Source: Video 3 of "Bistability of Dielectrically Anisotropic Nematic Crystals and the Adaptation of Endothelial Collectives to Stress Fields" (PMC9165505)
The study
The authors grow human umbilical vein endothelial cells (HUVECs) to confluence, expose them to steady one-way laminar flow in a custom flow chamber, and follow how the monolayer responds to low (1.4 Pa) or high (8 Pa) wall shear stress. They compare the cells with a physical model of liquid crystals.

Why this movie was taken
It belongs to the basic description of a monolayer, first grown without flow, after flow starts. This is the high wall shear stress case. The top panel is a live grey transmitted-light view (it looks like DIC, as in the paper's figures), with no fluorescent marker. The white arrow, pointing right, is presumably the flow direction. The lower panel plots wall shear stress (Pa) against time (min); it is empty in the first frame and shows a line at 8 Pa in the last. The printed clock runs from 00:00 to 08:15 h; the frame count suggests about 5 min per frame (inferred, not stated). Scale bar 50 µm.

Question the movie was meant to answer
Do the shape and arrangement of cells in a confluent monolayer change under this flow, and if so, how and when?

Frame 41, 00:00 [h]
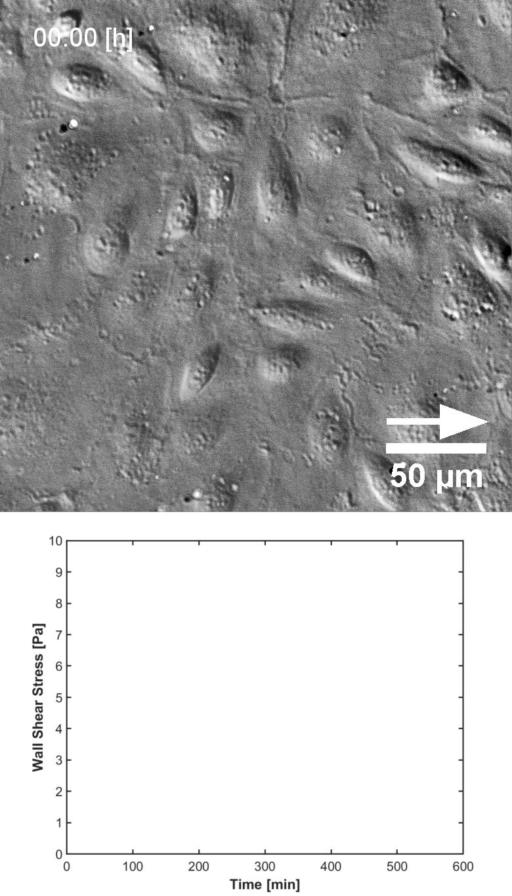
These HUVECs form a confluent monolayer at rest, a one-cell-thick sheet like the lining of a vein, with no common direction. Each cell spreads thin and bulges only over its nucleus, where granules, probably vesicles and other organelles, gather; the flat margins are so thin that most borders barely show. Where neighbours do reveal their contacts, junctions appear as fine ridges, several converging on one point in the upper part of the sheet, and I see no clear gap.

The raised cell bodies range from round to spindle-shaped. Some long axes lie across the arrow, some oblique, a few nearly along it, so any alignment is local, perhaps set by packing between neighbours. DIC shading exaggerates relief in one direction, so I read orientation from outlines.

In other work, endothelial cells sense shear through junctional complexes (PECAM-1, VE-cadherin, VEGFR2), ion channels, the glycocalyx and integrin adhesions, then remodel actin and junctions over hours. Because cadherin junctions couple neighbours, a reorientation must be negotiated collectively while the barrier holds. The experiment will impose 8 Pa, above typical average arterial shear and far above venous levels, and ask whether the cells elongate or turn, along or across flow, and how soon. The shear plot is still empty, so this serves as the baseline.

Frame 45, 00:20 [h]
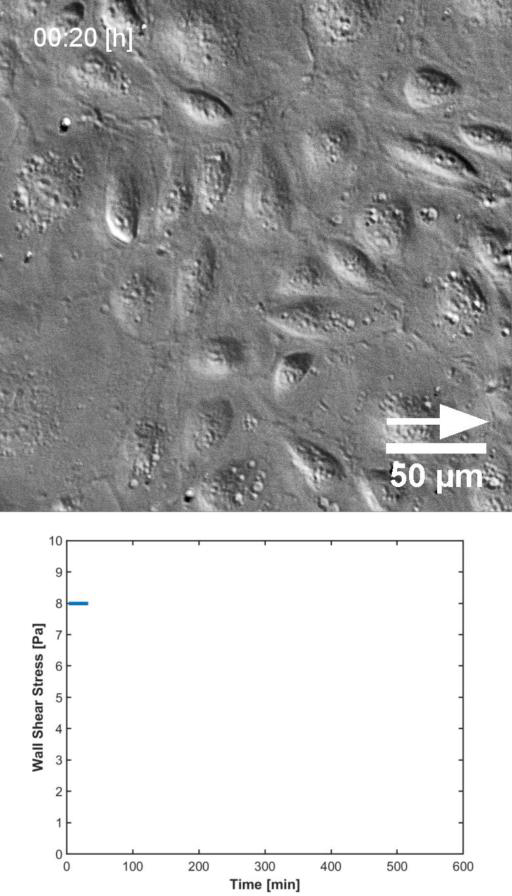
Flow is now on: the shear trace sits at 8 Pa from the 5-minute frame. The monolayer answers with individual rearrangements but no shared direction yet. Several upstream and lower bodies shift by roughly 10–17 µm in different directions, including against the arrow, while most others move less than about 5 µm, so the sheet is not simply being dragged downstream. Of two neighbours in the middle, one shortens and swings toward the flow axis while the other becomes narrower and more oblique. A rounded cell upstream sharpens into a tall spindle across the flow, while another flattens until its granules spread out.

The ridges that met at one point in the upper sheet fade as new ones appear nearby, suggesting that overlapping margins and junctions are being rebuilt; no clear gap opens. In other work, shear triggers calcium entry and Rho-family GTPase signalling within minutes, whereas alignment needs hours of actin remodelling. Such signalling may contribute here, but unstimulated HUVECs also wander, and one resting frame cannot separate the two.

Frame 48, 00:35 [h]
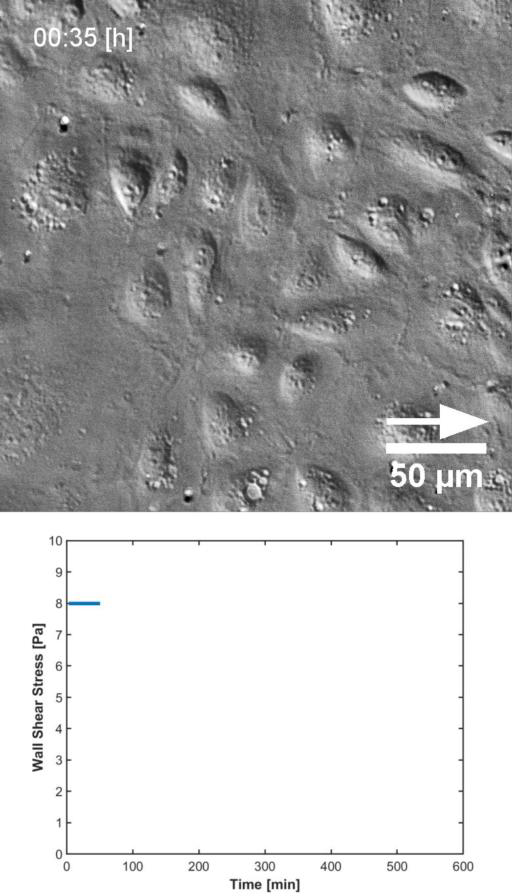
The monolayer is still unaligned, but its cell bodies now lean downstream together. About half of the readable bodies shift more than 2 µm along the arrow in 15 minutes and almost none go against it; several upright or rounded central cells travel roughly 5–12 µm while debris stays put, so this is not stage drift. One of these ends up against a granule cluster that had lain downstream of it, perhaps its own organelles. That pace is quick for confluent HUVECs, so part of it may be the nucleus and organelles moving within a spread cell; in other work, hydrodynamic drag pushes HUVEC nuclei downstream (PMC3798183). The faint margins cannot settle this.

Some cells move mainly sideways: the upstream spindle moves about 12 µm across the flow and broadens into a wedge, while another cell lower down also crosses the flow axis.

Shape changes still disagree. The most flow-aligned central cell shortens as its granules draw together, while a neighbour sharpens into an oblique spindle. Cell bodies thus drift downstream before any common axis appears, and no clear gap opens.

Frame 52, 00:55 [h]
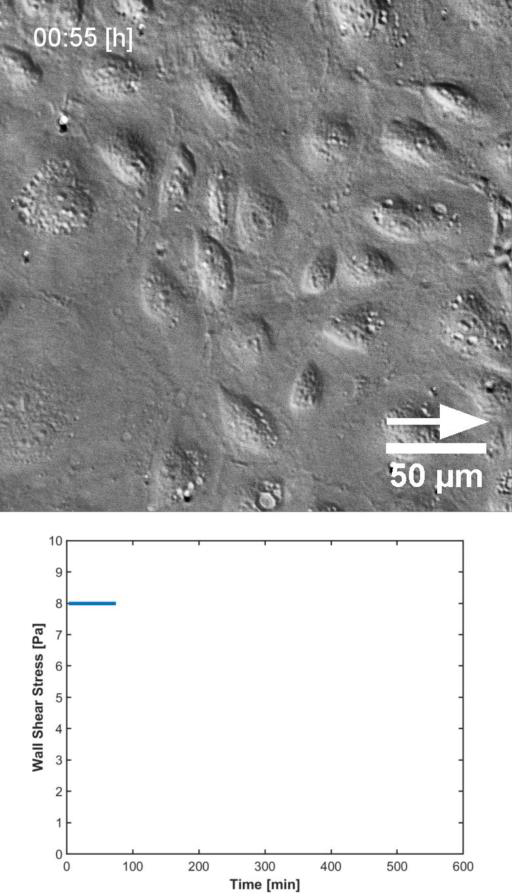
The downstream bias now reaches more of the monolayer, but the cells still share no common axis. At least six bodies, in the centre, lower sheet and upper edge, shift about 5–12 µm along the arrow in 20 minutes while attached debris stays put. Their unequal displacements, and one upper cell moving upstream as it broadens, argue against simple drift. Pushed nuclei or actively polarised migration could each explain this; the faint margins still hide which.

Shape remains unstable. Several central cells sharpen into spindles lying across or steeply oblique to flow, including one that had been irregular, while the oblique spindle noted earlier flattens again. Near the downstream edge, one granular cell instead stretches along flow. The crosswise group may be an early response or just local packing.

Fine ridges appear between bodies, probably junctions or overlapping margins being remodelled, and I see no clear gap. So displacement currently shows more directionality than shape.

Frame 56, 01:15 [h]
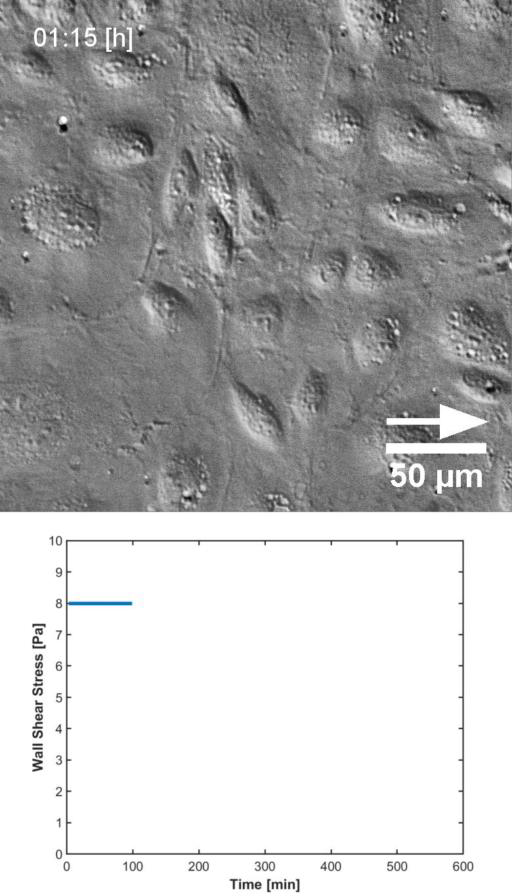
The monolayer is still negotiating direction cell by cell, with cooperation appearing only locally. In the centre, four bodies now pack side by side into a crosswise to oblique group; its lowest member narrows and moves about 15 µm across flow to wedge in below its neighbours. Nearby borders also show as long ridges running across flow. Crowding and junctional pulling probably shape this group, but it covers too few cells to count as a sheet-wide response.

Elsewhere, cells round up or turn. One upstream cell swings from oblique toward the flow axis, while a lower one loses its flow-wise elongation as it advances about 12 µm downstream. The granular cell near the downstream edge stays stretched along flow. Downstream bias thus persists, mixed with sideways movement.

Ragged dark borders also appear, one briefly near the downstream edge and another persisting in the lower upstream sheet. They could be folded or retracting margins, or small gaps, so barrier continuity is less certain than I implied earlier.

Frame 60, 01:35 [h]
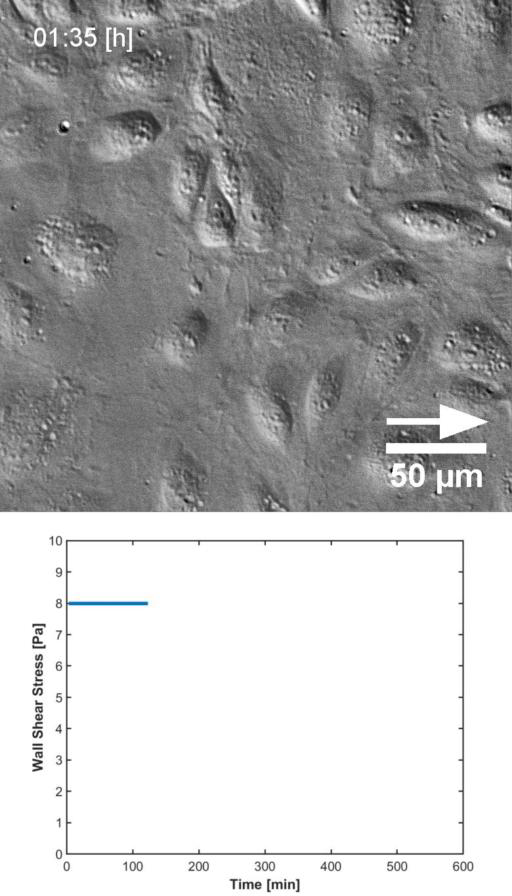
Fresh flow-wise elongation now appears downstream of the crosswise group, though the monolayer as a whole remains mixed. Two rounded neighbours that sat side by side slide into an oblique, overlapping arrangement over 20 minutes, and the downstream one stretches into a pointed spindle. The granular cell beyond them, already along flow, tapers further as it advances several micrometres. Actin remodelling and exchange of junctions probably let these cells lengthen without separating; a new oblique ridge marks the pair's shared border.

The general downstream drift meanwhile fades to a few micrometres per hour by 01:30. The whole field, debris included, then jumps about 3 µm before 01:35, so I discount that step, and the chamber may have been disturbed.

The central group resists alignment: its lowest member becomes a teardrop pointing across flow, squeezed between neighbours, and the spindle above moves upstream while drawing out crosswise. Lower down, another oblique cell becomes more upright, so crowding may still outweigh shear locally.

The ragged border in the lower upstream sheet shrinks and disappears, which favours a folded margin or small resealed gap over lasting barrier damage. The long crosswise ridges also fade, so those contacts were transient.

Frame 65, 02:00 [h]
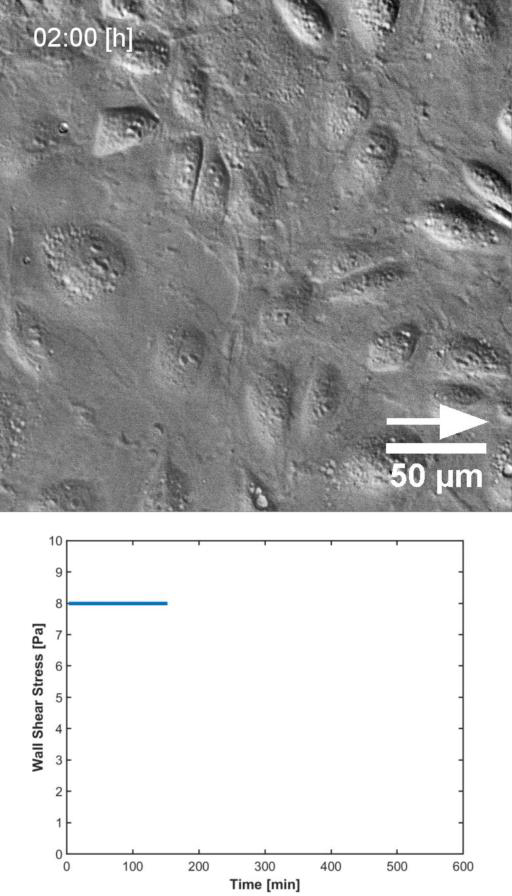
The monolayer is still remodelling contact by contact, and its net movement now tips upstream. One central-downstream cell moves steadily about 15 µm against the arrow, the spindle above the crosswise group also shifts upstream, and bodies going against flow outnumber those going with it by more than two to one. The granular cell near the downstream edge still advances, while the large granular upstream cell moves mainly sideways. With debris now fixed, this argues against passive drag; active migration probably contributes, with nuclear movement still possible.

In the crosswise group, the teardrop cell pushes on about 18 µm across flow, in the direction it was already travelling, until it lies side by side with its neighbour along one sharp border. Its wedge shape was therefore a passing stage of squeezing between cells. Downstream, the pointed spindle narrows further, close to the flow axis, whereas the granular cell broadens and tilts, roughly parallel to its neighbour. Order thus remains local.

A flat cell exposes a smooth, downstream-facing arc in the centre from about 01:45; it stays visible and withdraws upstream by roughly 5 µm rather than advancing. It may be a trailing margin or an edge overlapping a neighbour. I see no clear gap.

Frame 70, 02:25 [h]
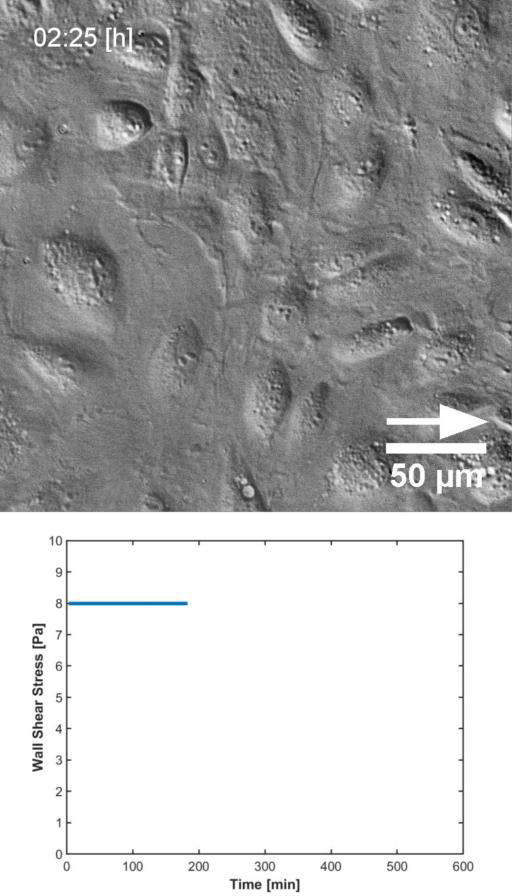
The monolayer lets a few more cells elongate along flow while its net movement stays upstream, at roughly 5 µm per hour. Over 25 minutes, a compact wedge in the lower downstream sheet draws out into a spindle close to the flow axis, even as its body shifts about 8 µm upstream. Its long axis and direction of travel are therefore separable, as expected if actin remodelling can elongate a cell without making it migrate with flow. A lower upstream cell also swings from steep toward the flow axis, but advances downstream.

The granular cell near the downstream edge instead loses its elongation as its granules spread out, and several lower bodies stay crosswise, so alignment is still reversible and local. The paired crosswise cells part as one moves about 12–15 µm across flow.

Contacts remain mobile. The central arc persists, becomes ragged and draws back upstream by several micrometres. A long ragged border in the upper downstream sheet shortens to a clump, perhaps a retracting fold or closing gap. A dark crescent at the new spindle's tip could be a steep edge or a small opening.

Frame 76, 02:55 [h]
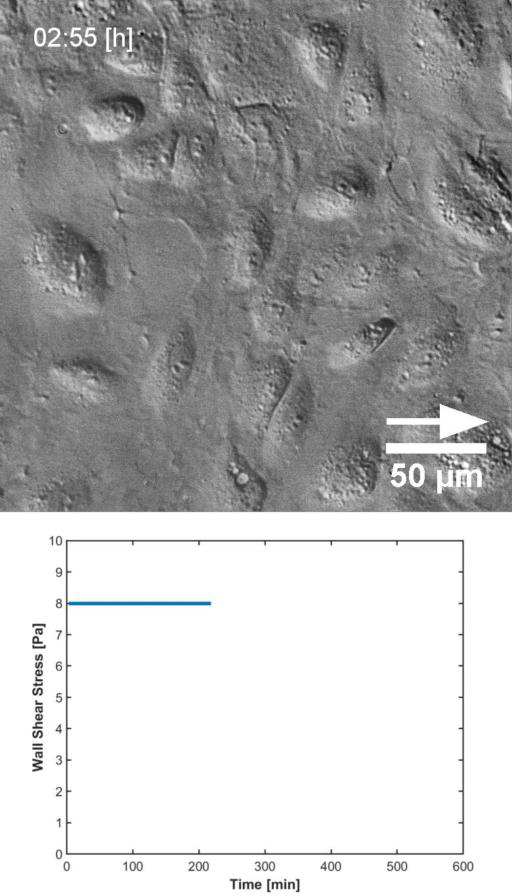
The monolayer keeps leaning upstream. With attached debris fixed, at least five bodies shift about 5–12 µm against the arrow, while the lower upstream spindle advances about 15 µm downstream as it narrows along flow. Cells moving into the flow cannot simply be pushed by it, which strengthens the case for active migration. In other work, shear polarises confluent endothelial cells upstream, faster as shear rises (PMC3798183), but polarity is not labelled here.

Shape remains undecided. An upright cell in the upper downstream half stretches along flow as it moves upstream, yet the new lower spindle shortens and tilts away, and a central cell narrows crosswise. Two lower neighbours close together along one sharp, curved border, presumably a junction or overlap.

The spindle's dark crescent becomes continuous with its flank, favouring a steep edge over an opening. The central arc pulls back about 8–10 µm in the same direction as the large granular upstream cell, as that cell's trailing margin might. The ragged clump anchors fine radiating ridges, probably tensed contacts or retraction fibres, then thins; no wide gap opens.

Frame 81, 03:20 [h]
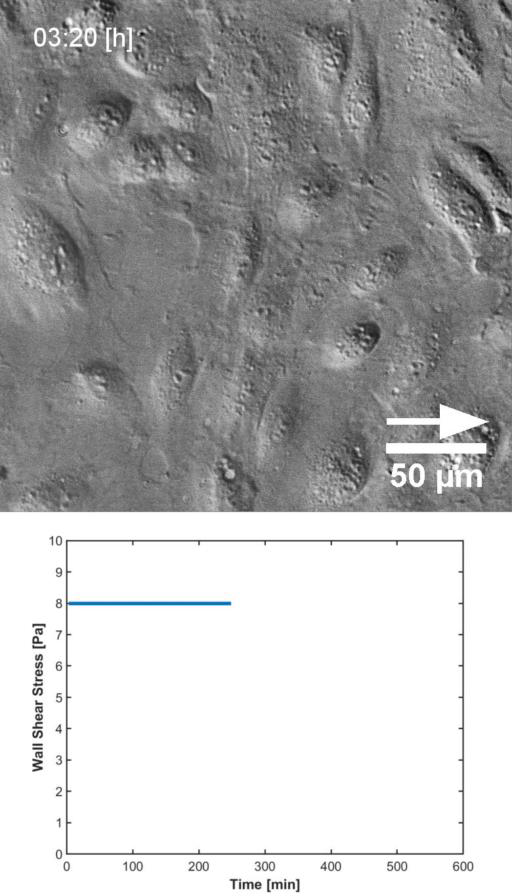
The monolayer keeps drifting into the flow: most bodies I can follow move upstream, including the large granular upstream cell (about 13 µm), a central-downstream cell (roughly 15–20 µm) and the granular cell near the downstream edge (about 10 µm). The lower upstream spindle again goes downstream. The persistence of this lean since about 01:35 supports active upstream migration, though hidden margins still leave nuclear movement possible.

Shape does not follow. Both flow-wise spindles in the lower sheet shorten, while upright cells persist or narrow in the centre and upper downstream half, so crosswise orientation now looks commoner than flow-wise, without being sheet-wide.

Behind the retreating large cell, a ragged border straightens into a long thin strand as its knot slides about 30 µm upstream and sideways, fast then slowing. That looks like a tensed contact or retraction fibre recoiling after release; it then fades without a clear gap opening. The central arc now holds position, and the paired cells' sharp borders soften, so contacts are still being exchanged.

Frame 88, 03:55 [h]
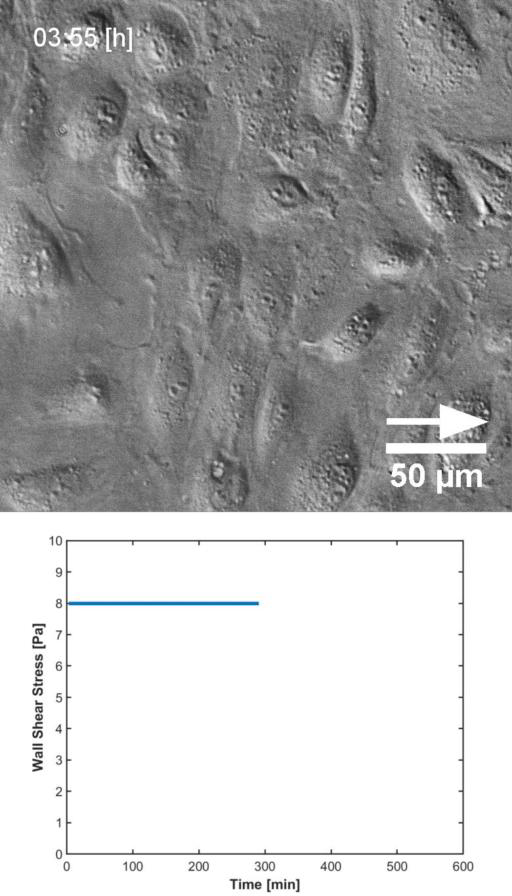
The monolayer continues to crawl against flow, and its cells now show what looks like rear retraction on their downstream side. The large oblique cell near the downstream edge moves about 10 µm upstream; its long trailing ridge holds, gives way around 03:40, and its lower end rounds up. A ragged knot draws toward the upper-central cell, joins its downstream tip and shrinks as that body shifts about 14 µm upstream. The large granular upstream cell also moves upstream, and after its pause the central arc behind it withdraws about 20 µm the same way, so the arc is probably that cell's trailing margin. Delayed adhesion release followed by actomyosin contraction would explain all three, and favours active migration over nuclear movement alone. A small central-downstream cell travels about 10 µm with flow.

Below that cell, a rounded neighbour becomes oblique and extends a fine upstream process without relocating, perhaps a protrusion or a retraction fibre.

Crosswise-to-oblique bodies now form a loose row through the centre and lower sheet, while at least one cell at the lower upstream edge lies along flow. Order is spreading across flow, but still incompletely. Detached strands fade without a lasting gap.

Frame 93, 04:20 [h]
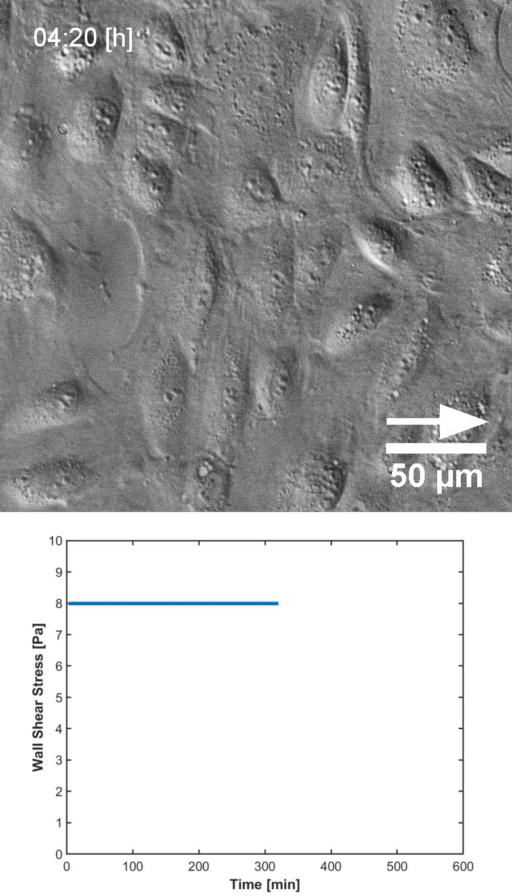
The monolayer keeps migrating upstream while crosswise order consolidates in the centre and lower sheet. The upper-central cell crawls steadily, about 13 µm against flow; its trailing knot springs about 15 µm after it within ten minutes, then stalls. Quick recoil behind a steady body again suggests abrupt release of a tensed rear attachment. The large oblique cell near the downstream edge follows upstream by about 8 µm.

The small cell below it turns from along the arrow to oblique, with a steep lower flank, and now moves upstream too. Tall bodies and upright borders persist in the central and lower row, but the lower upstream cell lengthens close to the flow axis while moving about 12 µm upstream, so axis and travel remain separable.

A long curved border sharpens between the upper pair and the large oblique cell, probably a remodelled junction or overlap. The fine upstream process noted earlier withdraws with little body movement, favouring a failed protrusion. No lasting gap is evident.

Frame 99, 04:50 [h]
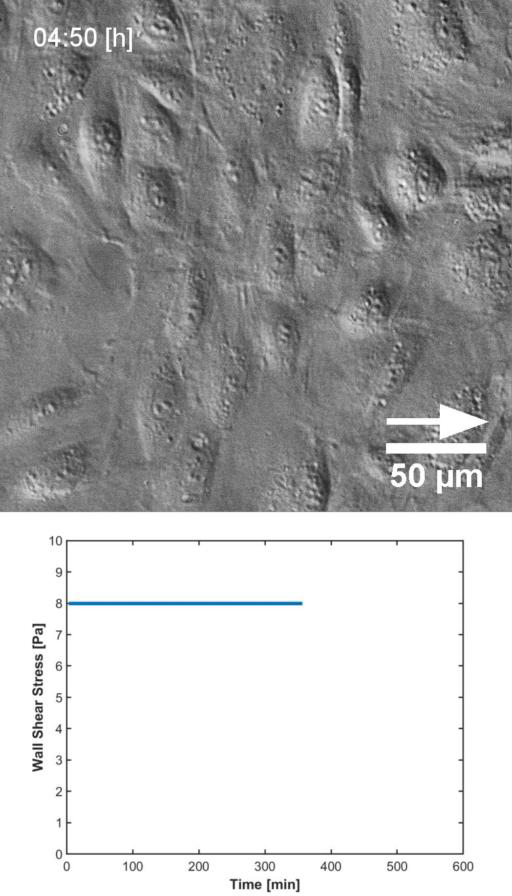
The monolayer's crosswise order now extends into the upper sheet, while net upstream travel becomes less uniform. The tall upper upstream cell sharpens into a larger spindle across flow, two central bodies lie upright side by side, and the oblique cell downstream of them shortens and steepens. The two cells along the lower upstream edge still lie near the flow axis, so alignment remains incomplete.

Several bodies also travel along this crosswise axis: one lower-central cell glides steadily about 20 µm across flow, and the small downstream cell shifts about 9 µm the same way. Another central body still moves about 13 µm upstream. Fine parallel ridges running across flow appear above the gliding cell by 04:45, perhaps actin bundles or tensed membrane folds.

The long curved border peels from the large oblique cell and draws toward the upper pair, so it was more likely their trailing margin than a stable junction, as I had suggested. The central arc retracts and shortens; I see no clear gap.

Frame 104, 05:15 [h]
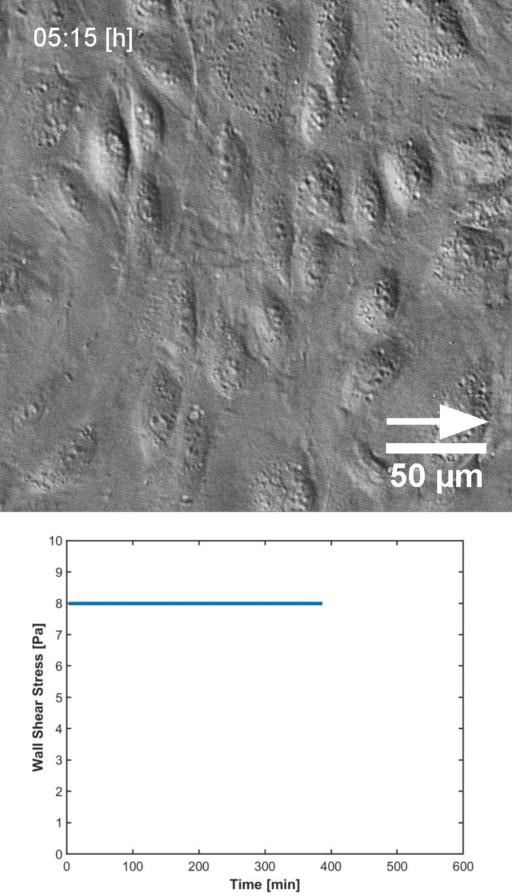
The monolayer strengthens its crosswise order, now by neighbours lining up side by side. In the upper downstream half, the small oblique cell swings upright and moves about 12 µm across flow, slotting between two upright bodies to form a row of three. A central cell draws out into a tall spindle, and the upper-central cell narrows beside its ridge. Further upstream, two neighbours converge by roughly 5 µm each, one with flow and one against it, until a sharp crosswise border separates them. Opposed movements like these point to active contact remodelling; parallel packing probably helps pass orientation from cell to cell, as in a nematic liquid crystal.

Upstream travel persists, averaging about 4 µm per hour over the field: a lower downstream cell moves about 10 µm against flow. The lower upstream pair loses its flow-wise elongation, one flattening and the other becoming compact and oblique, so resistance there is weakening.

The fine parallel ridges fade within about 10 minutes, favouring transient folds over stable actin bundles. The central arc fades too, without an evident gap.

